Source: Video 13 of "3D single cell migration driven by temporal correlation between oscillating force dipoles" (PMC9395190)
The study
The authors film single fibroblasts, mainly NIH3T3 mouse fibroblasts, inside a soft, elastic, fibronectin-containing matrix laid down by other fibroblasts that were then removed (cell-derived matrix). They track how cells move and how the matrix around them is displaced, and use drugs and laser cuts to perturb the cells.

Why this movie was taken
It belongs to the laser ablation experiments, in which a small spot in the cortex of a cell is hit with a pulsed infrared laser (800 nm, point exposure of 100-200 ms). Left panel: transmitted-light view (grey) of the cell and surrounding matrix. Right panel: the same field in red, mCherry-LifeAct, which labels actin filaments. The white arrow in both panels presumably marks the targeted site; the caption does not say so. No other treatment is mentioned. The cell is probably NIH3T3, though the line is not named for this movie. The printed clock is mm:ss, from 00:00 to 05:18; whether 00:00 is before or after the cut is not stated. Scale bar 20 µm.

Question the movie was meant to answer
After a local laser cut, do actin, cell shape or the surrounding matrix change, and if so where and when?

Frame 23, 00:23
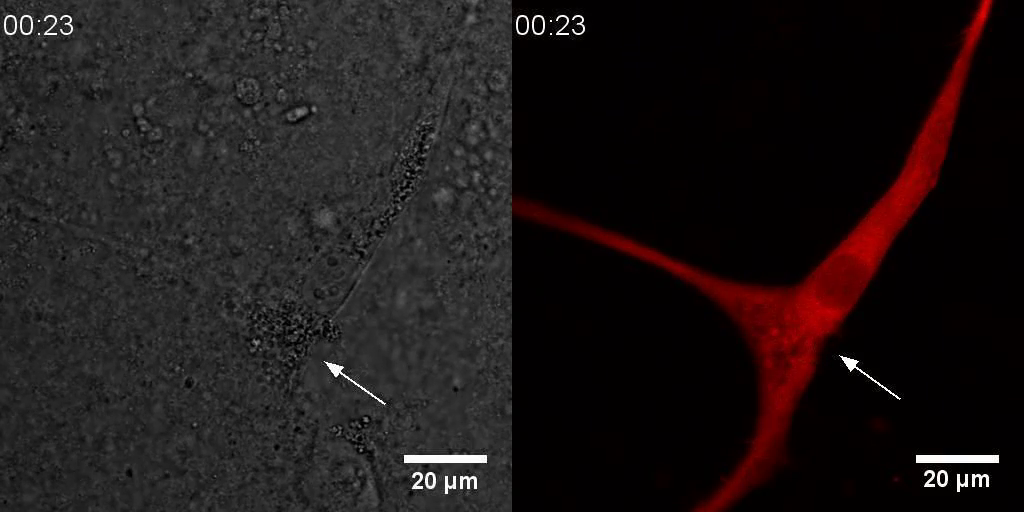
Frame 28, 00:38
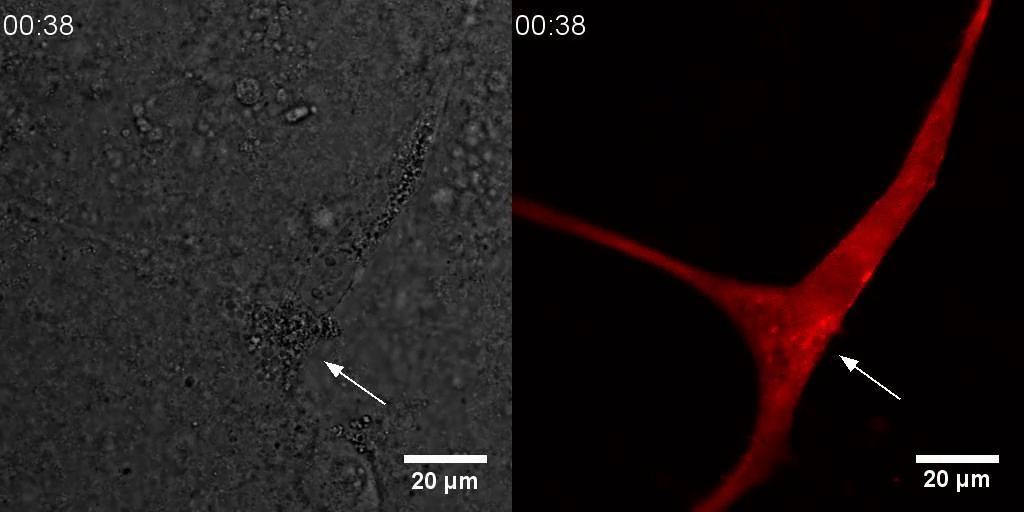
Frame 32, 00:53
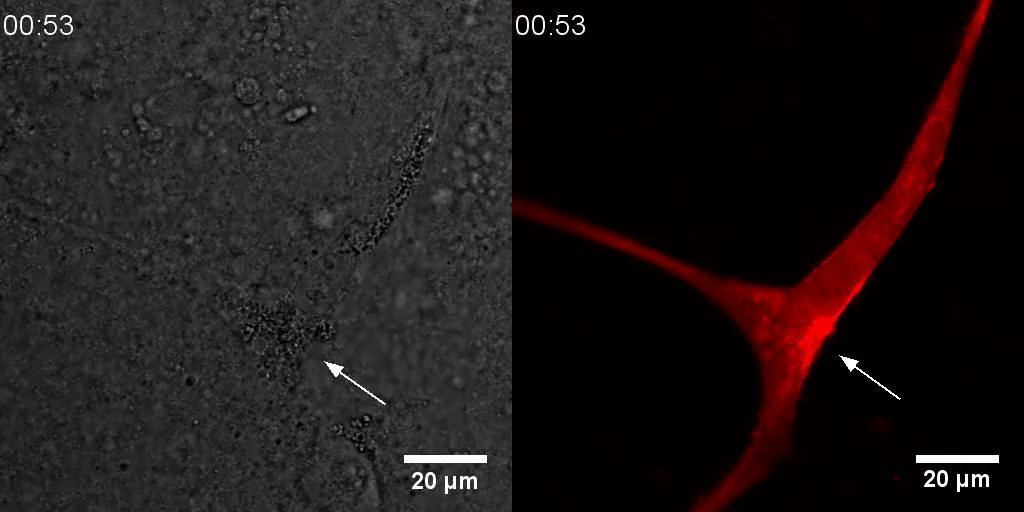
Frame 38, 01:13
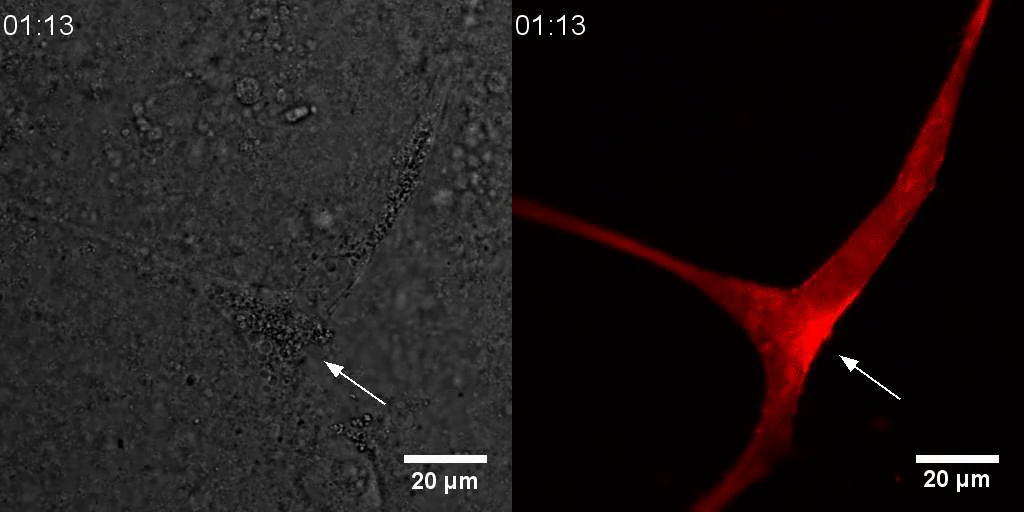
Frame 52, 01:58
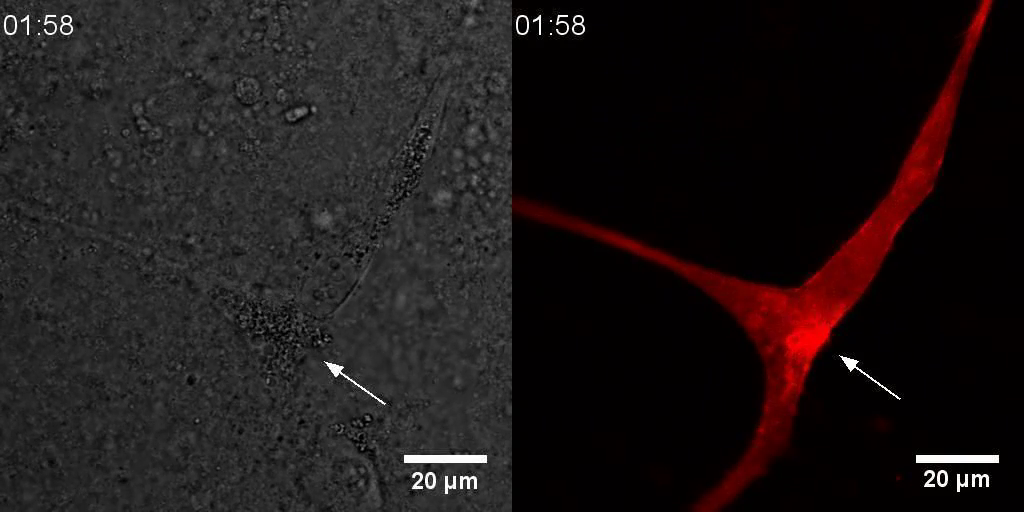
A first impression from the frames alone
Actin appears at a remote edge spot before the wound mass forms, then a strip converges on the wound. A compact LifeAct spot is clear at the edge beside the nucleus at 00:33, when wound patches are still faint. It lengthens into a strip by 00:38 to 00:43, joins the wound mass by 00:53 and shortens toward it by 01:23. My notes put the spot about 24 µm from the wound; by eye on the sheets it is nearer 18 to 21 µm, depending on whether the notch or the arrow tip is taken as the wound. Wound actin is expected to start at the wound. A remote seed could mark the end of a torn cortical segment that recoiled to the nucleus and is now being hauled back, a site where nucleus and cortex are pressed together, or the front of a signalling wave. The inward shift of the brightest point could be flow or a moving assembly zone. These explanations are guesses.

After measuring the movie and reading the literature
Wounded cell's actin first brightens far from cut
In the one cell that could be checked, a small actin spot brightened 20 µm from a laser cut, at the far end of the nucleus, about one 5-second frame before actin clearly rose at the wound; a bright edge strip then joined the two and its outer end drew in towards the wound over about 85 seconds.

Everything here rests on one cell and one cut, and the tests that would tell moving filaments from a moving assembly zone cannot be run on this movie.

A laser spot hit the edge of a three-armed fibroblast between 00:05 and 00:06: the bright actin dot there vanishes and a shallow notch remains. For about 20 s the cell relaxes; material on the cut arms moves 1.0-1.3 µm away from the cut while texture outside hardly moves.

At 00:28, one sample earlier than the first reader saw, a compact actin spot appears on the same edge 20 µm up the cell, where the edge passes the far end of the nucleus. It is the only focus found on the rim at that moment and the strongest at 00:33. Wound actin becomes comparably bright by 00:38, and the edge between fills in last. The lead is about one 5 s frame in one optical plane. Averaged wound signal was already creeping up, and the wound edge was about 2 SD above baseline at 00:28 against about 4 SD at the spot, so the order is likely but not secure.

The brightest point then shifts 3.2 µm towards the cut in 20 s, while the nucleus beside it moves about 1.0-1.3 µm. It becomes the outer end of a strip whose end goes from 20.7 to 7.9 µm from the cut by 01:53; the other end, down the lower arm, stays put. I favour contraction drawing an edge cable in, at about even odds. Against it, signal over the segment rises 58%, the distal edge dims as well, and no independently tracked material moves more than about 3.3 µm by 01:33. A shifting zone of assembly and loss would fit much of this.

The torn-and-recoiled segment is poorly supported: recoil is about 1 µm, not 20. A nuclear role rests on one coincidence of position, and rim dots of similar onset strength occur elsewhere later.

The paper already shows the main part. Fig. 5c is this cell, and its heatmap plots the diagonal converging on the cut from about 17 µm away, named a focused actin flow. The passages read do not mention the remote first spot, its lead or the nucleus. The only other cut cell with an actin series is cropped to the wound and shows actin there by 8 s. Convergence towards a locally activated zone is known in the same cell line, far slower. What is left is a remote starting point in one cell: worth a targeted repeat, not yet a phenomenon.

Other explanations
1. Moving assembly or disassembly zone (RhoA/Ca2+ wave, or a retreating activation zone), about 35%. For: two seeds with the gap filled later, net signal gain, strip end outrunning all tracked material. Against: the spot stays compact while it shifts; no front spreads out from the wound first.
2. Cortex torn at the cut that recoiled to the nucleus, under 5%. Recoil is about 1.3 µm, not 20, and nothing bright is seen travelling outwards at 00:06-00:23, though that stretch is slightly blurred. A new tear at the nuclear end at about 00:28 is possible, about 5%, untested.
3. Nucleus-edge contact or calcium-driven perinuclear actin (INF2 rim). Could explain the place, not the motion. Against: one edge spot, no rim round the nucleus. Rests on one coincidence of position; could add to 1 or the main reading.
4. Optics: wound actin rising first out of plane. Focus changes after the cut (nucleoli sharpen). Could erase a 5 s lead, not create a moving edge spot. About 35% that the ORDER is not real, counting the early wound rise as well.
5. Chance edge focus, about 5%. Other rim dots occur: mostly 35-50, one of 61 on the distal arm at 02:28 and one of 62 at 05:08, with no recorded second cut, as strong as the spot at onset. Against: none at that site before, and no other isolated remote focus was seen to join the wound by a strip.

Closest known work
Nearest: PMC9395190 (source, opened): Fig. 5c plots and names the converging flow in the same cell. Left as new: only that the first clear actin is a remote spot, about one frame ahead, at the far end of the nucleus (1 cell).
PMC5477492 (opened): NIH 3T3, local optogenetic RhoA activation makes myosin flow from both fibre ends to the activated zone. Same: convergence along a fibre. Differs: about 3 nm/s against about 170 nm/s for the strip end here (which may not be flow); no wound; no remote seed in passages read.
PMC6636100 (opened): laser-wounded HeLa; wound actin above baseline after 30 s; no ring or other spatially defined enrichment in more than 37 assays. Similar delay; no remote seed.
PMC9564287 (opened): Dictyostelium wound actin assembles de novo without cortical flow, unlike large eggs. Bears on rival 1.
PMC12868199 (opened): force or calcium gives a transient INF2 perinuclear actin rim in seconds to minutes. Similar time and place, different shape.
PMC8509258 (opened at keywords): review; no remote seed in passages read.
Others seen as titles and abstracts only.

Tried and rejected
Pale patch at 00:38 as a bleb left by retreating cortex: rejected, the pale band pre-dates the cut (mean 53-56 at 00:05). Stage drift: rejected. Pre-existing dot: rejected. Whole-cell shortening alone: rejected, too small. Dark zones in the fixed-position kymograph: the edge moving inwards. Template on red texture at s65: captured by the strip, discarded. Peak positions from 00:53 on in a check: clipped by my search window, withdrawn. Dimming behind the strip as proof of withdrawal: dropped, the distal edge dims too. Videos 14 and 6 as replicates: unsuitable.

